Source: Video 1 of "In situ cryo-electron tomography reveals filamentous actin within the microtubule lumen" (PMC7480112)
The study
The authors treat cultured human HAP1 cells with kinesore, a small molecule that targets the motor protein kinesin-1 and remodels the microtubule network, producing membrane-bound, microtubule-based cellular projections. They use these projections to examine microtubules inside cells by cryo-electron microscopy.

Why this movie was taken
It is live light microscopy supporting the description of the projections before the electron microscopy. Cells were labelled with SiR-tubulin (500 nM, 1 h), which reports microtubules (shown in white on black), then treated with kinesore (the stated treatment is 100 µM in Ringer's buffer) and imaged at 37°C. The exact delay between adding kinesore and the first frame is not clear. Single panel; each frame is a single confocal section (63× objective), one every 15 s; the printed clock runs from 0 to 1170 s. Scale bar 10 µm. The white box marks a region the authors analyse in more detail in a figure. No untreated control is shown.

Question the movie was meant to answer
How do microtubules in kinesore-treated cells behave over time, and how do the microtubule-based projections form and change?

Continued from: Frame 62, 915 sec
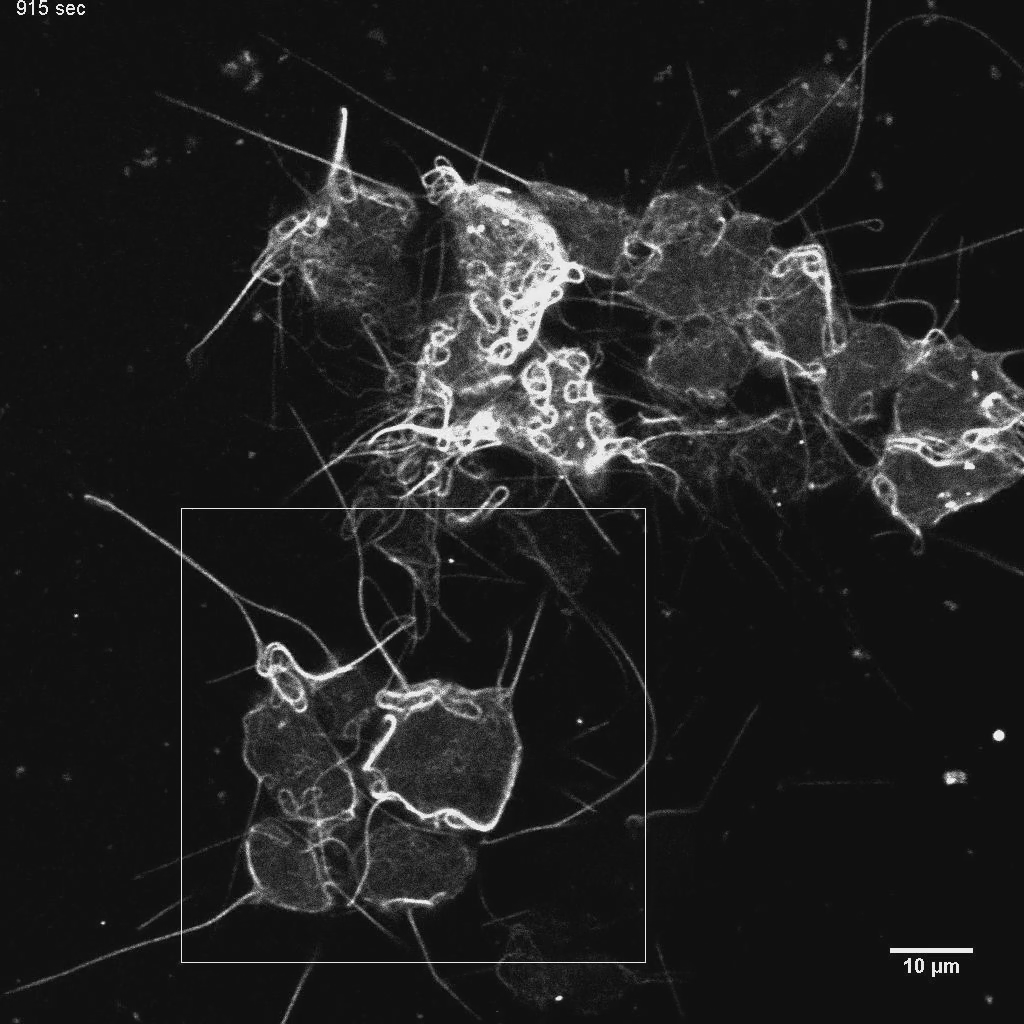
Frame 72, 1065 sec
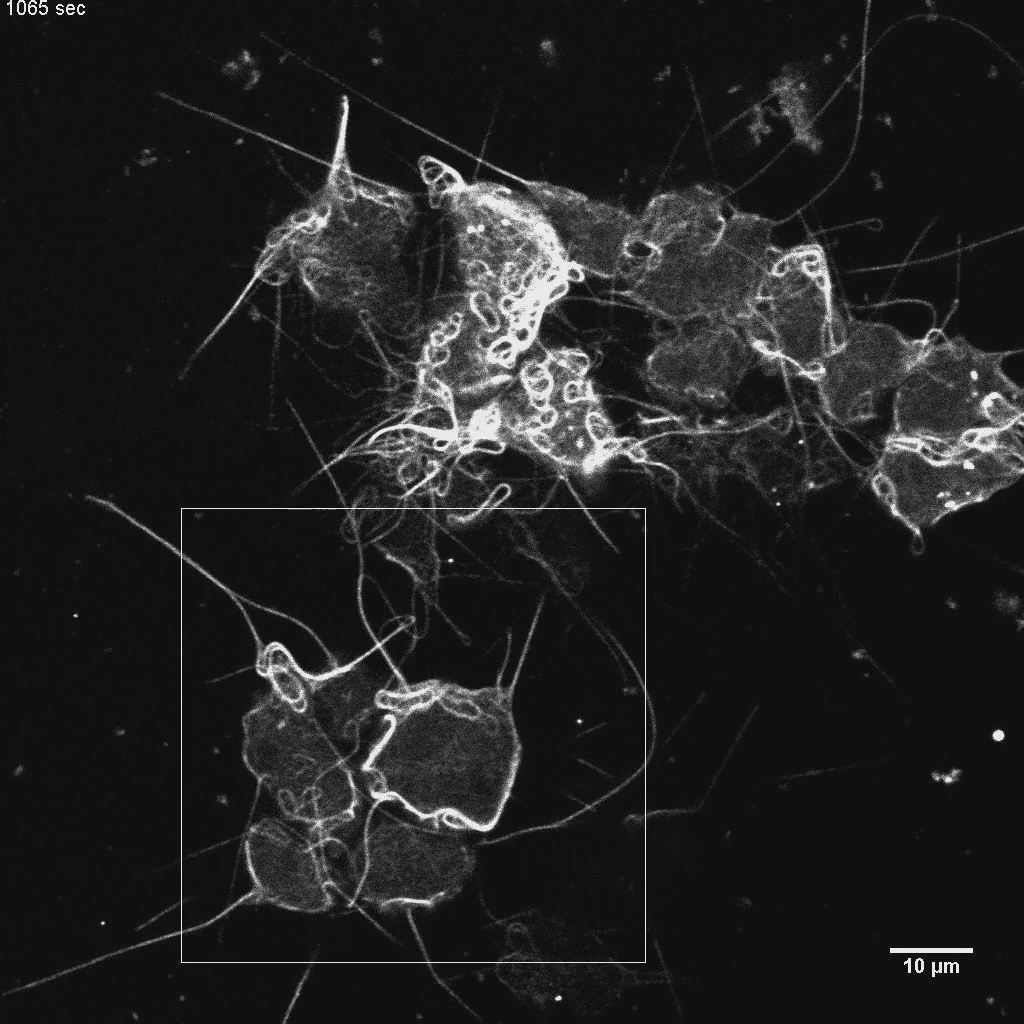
The cells still drive small outward movements from a few loaded sites, while most of the network holds its shape. The left-edge cell advances its upper spike by a little over 1 µm. Its long shaft regains about 2 µm of visible reach as the small loop at its tip narrows to a thin line, although rotation or untilting of the hairpin could account for much of this.

In the upper strongly labelled cell, the small extra loop merges into the crossed cage, which by about 990 s has a larger, rounder outer loop. The cage then leans outward 1–2 µm and tapers toward its tip, keeping its inner crossings. Bundle stored in the folds is probably being paid out against the membrane. Along the left flank of these cells, bundle instead winds into a chain of small coils, so compression or twisting continues nearby.

Boxed cortical bundles and their projections barely change, so bending there is held stably, with little net sliding or disassembly.

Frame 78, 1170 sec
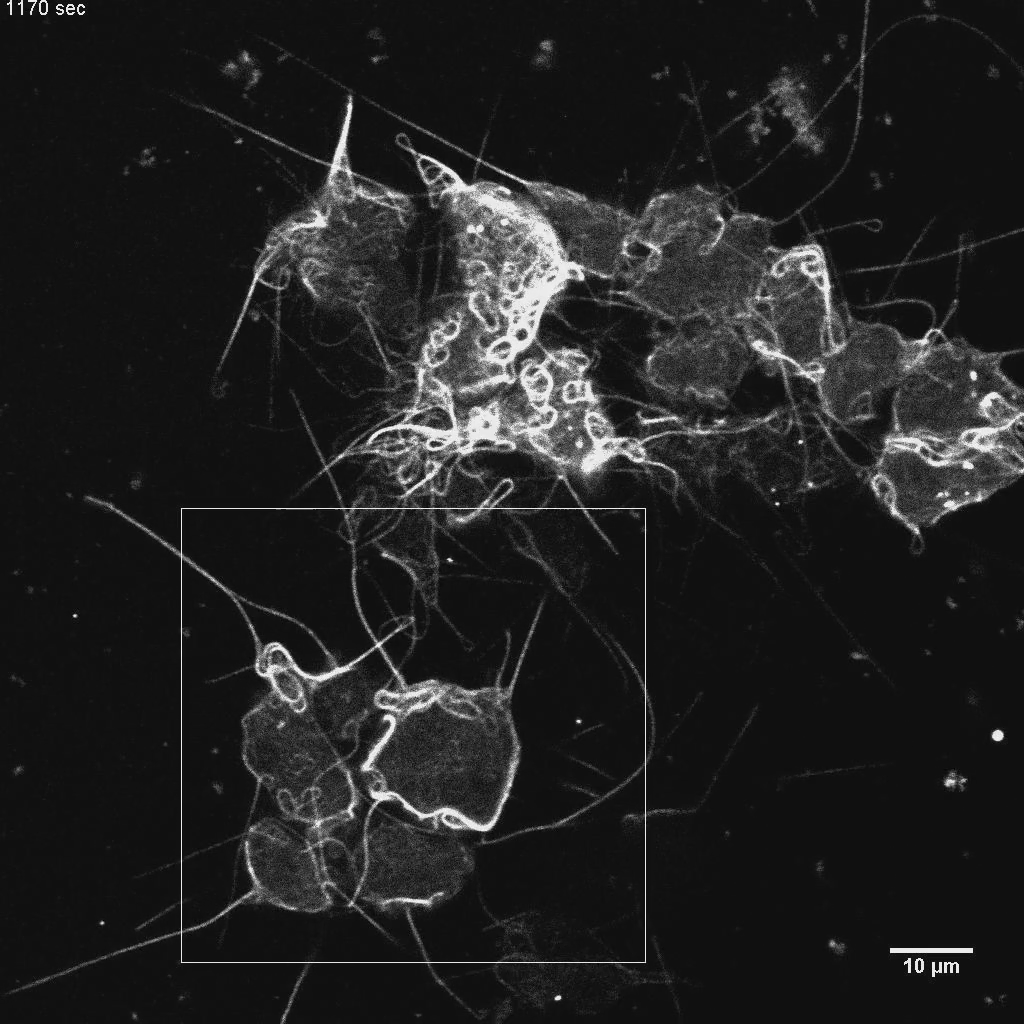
The upper strongly labelled cell now turns its stored bundle into a new projection. Its crossed cage begins to open at the tip at about 1110 s, and a narrow hairpin ending in a small loop emerges, reaching roughly 3-4 µm within about 30 s and then slowing. Below it the cage narrows to a cone. The earlier folding and outward bulging were therefore probably a loading stage, with bundle pushed against the membrane until it deformed into a thin tube. The folded leading end again favours sliding or release of bending over growth at free plus ends alone, though the motor is not seen.

The left-edge cell's long shaft swings inward by several micrometres between about 1125 and 1140 s and shows a small loop at its tip, with no clear gain in length. It probably pivots near its base.

Boxed cortical bundles stay nearly fixed. The movie thus ends with rare, local outgrowth from loaded sites in an otherwise stable network.

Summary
Microtubules are stiff polymers, so bundles pushed inside a cell must bend, coil or deform the membrane. At 0 s these kinesore-treated HAP1 cells already hold cortical bundles, loops and long projections, and few keep a radial array. The left-edge cell drives a thick bundle out by about 5 µm by 195 s, and its leading end is a hairpin from 225 s. It reaches farthest at about 450–480 s, then loses several micrometres of visible reach and regains about 2 µm by 1065 s. In the box, a bulging loop on the round cell leaves as a hairpin and reaches about 13 µm by 315 s, at up to about 9 µm/min. From 525 to 585 s a second looped bundle runs up the same shaft. Two more hairpins leave the lower mesh by 765 s. Strongly labelled neighbours repeatedly coil and straighten their loops. Boxed bundles become nearly fixed only after about 825 s, and a folded cage sends out a looped projection after 1095 s. Kinesin-1-driven sliding is the probable force, opposed by bundle stiffness and membrane, but the movie does not show the motor.

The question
The movie answers this partly. It shows clearly that bundles coil, straighten, bend and swing within tens of seconds, while many others persist for almost 20 minutes. It also shows how several projections form: looped or folded bundles move outward from the left-edge cell, the round boxed cell, the lower mesh and the cage, and later bundles can follow the first along an existing shaft. Most projections predate the first frame, so their origin is unseen. Evenly labelled bundles cannot fully separate sliding from polymer growth, and movement through one confocal section can mimic length changes. Without an untreated or dye-only control, kinesore's effect cannot be separated from stabilisation by SiR-tubulin.

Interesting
1. Projections often lead with a hairpin or loop (left edge and round cell from 225 s, lower mesh 615–765 s, cage 1110–1170 s), and second folded bundles travel inside existing shafts (435–690 s). Bundles may be pushed out bent and slide along one another, rather than growing from free plus ends. I am confident of the shape, less of the mechanism. Photoactivated tubulin marks and EB3 comets would separate sliding from growth; cryo-tomography could check whether filaments turn at the tip.

2. Loops bulge before they extend: for about a minute in the round cell (150–210 s), and for minutes in the cage, whose base narrows to a cone. Load may build until membrane resistance is overcome. These are two events, so confidence is low to moderate. A membrane label with volume imaging, and altered membrane tension, would test whether outgrowth has a threshold.

3. The round boxed cell becomes squarer as its cortical bundles straighten; one bundle end still curls into a loop until about 825 s, after which little changes. Bundles may set cell shape through stored bending, or crosslinks may lock their curvature. The shape change is fairly clear, the cause uncertain. Laser cutting should make elastically loaded bundles spring straight; kinesore washout and lower dye would test motor and dye contributions.

